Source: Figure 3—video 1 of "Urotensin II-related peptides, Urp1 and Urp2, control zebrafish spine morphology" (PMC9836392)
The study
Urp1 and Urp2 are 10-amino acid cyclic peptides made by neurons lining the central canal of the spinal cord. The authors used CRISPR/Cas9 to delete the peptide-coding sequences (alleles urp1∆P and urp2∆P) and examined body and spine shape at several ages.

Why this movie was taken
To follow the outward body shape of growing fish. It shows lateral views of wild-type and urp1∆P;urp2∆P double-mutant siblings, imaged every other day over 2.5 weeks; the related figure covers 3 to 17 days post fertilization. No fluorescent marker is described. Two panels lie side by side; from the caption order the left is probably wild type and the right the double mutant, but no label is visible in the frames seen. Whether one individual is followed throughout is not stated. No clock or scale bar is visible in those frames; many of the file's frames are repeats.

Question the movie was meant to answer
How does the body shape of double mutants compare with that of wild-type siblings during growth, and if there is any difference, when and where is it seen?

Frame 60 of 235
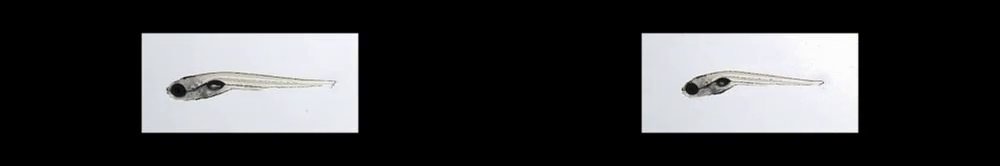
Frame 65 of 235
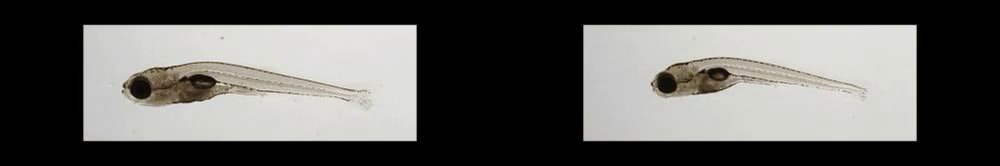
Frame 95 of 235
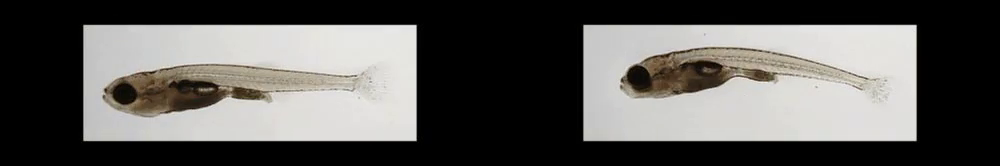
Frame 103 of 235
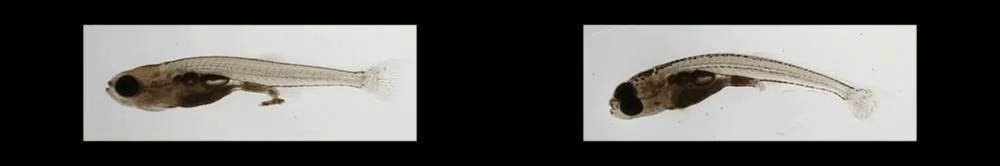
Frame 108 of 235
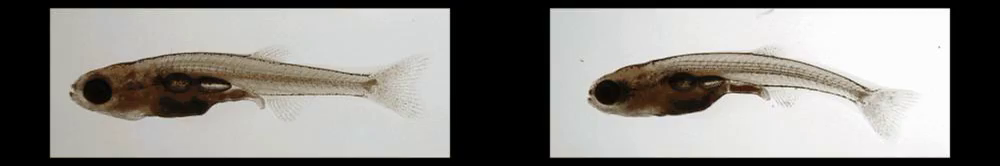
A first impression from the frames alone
Curvature appears within one sampling interval and then does not clearly worsen. Slopes of the two groups overlap at about 9 days, yet at about 11 days every presumed mutant is bent (about 13 to 25 degrees against 5 to 8). At 15 and 17 days the typical turn is still only about 21 to 22 degrees against 11 to 12, so the excess over wild type has not grown although the fish have lengthened. A steady force imbalance acting on a growing body might be expected to increase the bend. A rapid onset with a plateau suggests a sensitive window, perhaps set by early centrum formation, rising swimming effort or fin development, after which the axis stiffens or is counteracted. The window is inference.

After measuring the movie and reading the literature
The bend starts fast, then changes shape
Young zebrafish lacking two spinal peptides are clearly bent by about 11 days, and although the overall trunk-to-tail angle then stays roughly level to 17 days, the back keeps departing further from the normal shape as the trunk flattens and the tail turns down more.

What could not be tested comes first: no fish is followed, the back outline stands in for the spine, and nothing here tests cause. Genotype and age are inferred from layout.

Zebrafish lacking Urp1 and Urp2 begin straight and bend as they grow. The first reader saw the bend arrive within one two-day interval and stop worsening, and suggested a sensitive window. The arrival is real. The stop is true only for a trunk-to-tail angle.

The movie is a series of stills. I traced each back without its fins. Groups match at 7 days and overlap at 9 (7.0 vs 10.1 degrees). By 11 days they separate (8.4 vs 21.0), and 35 of 35 mutant stills at 11-17 days exceed the wild-type maximum (34 of 35 with another fit). The excess then stays near 13-15 degrees, with a loose slope of 0.25 deg/day (CI -0.70 to 1.13).

A single angle misses shape. At 17 days the trunk turn is below the whole wild-type range in 14 of 16 mutant stills, against 1 of 5 at 11 days, while the tail turns down more. Total departure from wild-type shape grows from 16.7 to 28.5 degrees; 11 of 16 stills at 17 days exceed every 11-day mutant.

Several results limit this. Without the 17-day stills, the growth in total departure is not significant (p=0.11), though the trunk and tail trends remain (p=0.036, 0.016). The tail trend weakens with another fit (p=0.07). The trunk flattens rather than reverses in most fish. Four 17-day wild-type stills appear repeated and were dropped; repeated mutants cannot be excluded.

Onset may also be less sudden than it looks: 4 of 5 mutants at 9 days already exceed held-out wild types in total departure, but so does 1 of 5 at 7 days. Size contributes perhaps, yet similar-length fish turn 14.0 degrees at 9 days and 29.5 at 11.

The paper already reports onset at 9-11 days and worsening up to 17 days, and draws arcs becoming S-shapes. Bends multiply by one month and are severe at three; one double mutant at 12 months is more bent than one at 3. One 3-month wild type stays straight. These speak against a bend that sets and stiffens.

Conclusion: rapid onset is known, a closing window is not supported, and the small addition is that net angle levels off while trunk and tail diverge. Whether this is compensation is untested.

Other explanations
(1) Sensitive window then stiffening (first reader): about 7%. For: large 9-11 dpf gain and flat net angle. Against: shape still changing at 17 dpf (11 of 16), several bends at 1 month, 3-month total Cobb angle 197.5±38.9, and a double mutant at 12 months more bent than another at 3 months (1 fish each). Needed test: timed rescue or loss; cannot be run here.
(2) Onset gated by size: about 45% as a contributor (compatible with the best explanation). For: stills lengthen 216 to 258 px from 9 to 11 dpf; larger 9 dpf mutants turn more (rho 0.82, n=5, p=0.09). Against: similar-length fish (about 243 px) turn 14.0 at 9 dpf and 29.5 at 11 dpf, and within 11 dpf the trend is opposite (rho -0.5, not significant).
(3) Gradual onset made step-like by 2-day sampling of 5 fish: about 40%. For: 4 of 5 mutants at 9 dpf exceed held-out wild types. Against: 1 of 5 also does at 7 dpf, and net turn at 9 dpf is p=0.31.
(4) Posture or mounting: under 5% for the main difference; wild types imaged alike stay straight. It may add spread (103R, head down, 29.5).
(5) Sampling of different or repeated fish hides net worsening or creates the shape trend: about 25%.

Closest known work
PMC9836392 (source, opened) is nearest: same fish, same 9-11 dpf onset, progressive worsening stated and S-shapes drawn. Left as new: only the measurement that net angle is flat while front and tail segments move apart. PMC9464966 (katnb1, opened in part): curves from 17 dpf, mostly 21-23 dpf; cites ptk7a from about 14 dpf; same juvenile onset, different age. PMC7240301 (opened in part): constitutive muscle Urp2 gives curvature that intensifies, a heat-shock pulse a transient one; embryos and larvae, gain of function. PMC10073078 (pkd2l1, opened in part): late hyper-kyphosis; cites Gaillard 2023 on Urp1/Urp2 in larvae, the closest parallel study, not returned by the search and not read. PMC8826430 (review, opened in part): no urp window found in passages read. PMC13622125 (tph2, only abstract available) and PMC11466456 (abstract only): juvenile onset in other mutants.

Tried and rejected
Wide masks included fins and were replaced. A check ran out of memory, a check gave no output, a check found no file. Automatic tail-base detection failed at 15-17 dpf and was replaced by hand marks. Fit degrees 4-7 tried: net turn is stable; segment results vary and degree 7 is noisy for wild type at 17 dpf. Raw total turning was rejected because wild-type outlines also gain a hump. Length alone as the cause of onset was tested and is not enough. My first wording, that the trunk 'reverses', was dropped after counting (0 of 16, or 5 of 16 by fit).

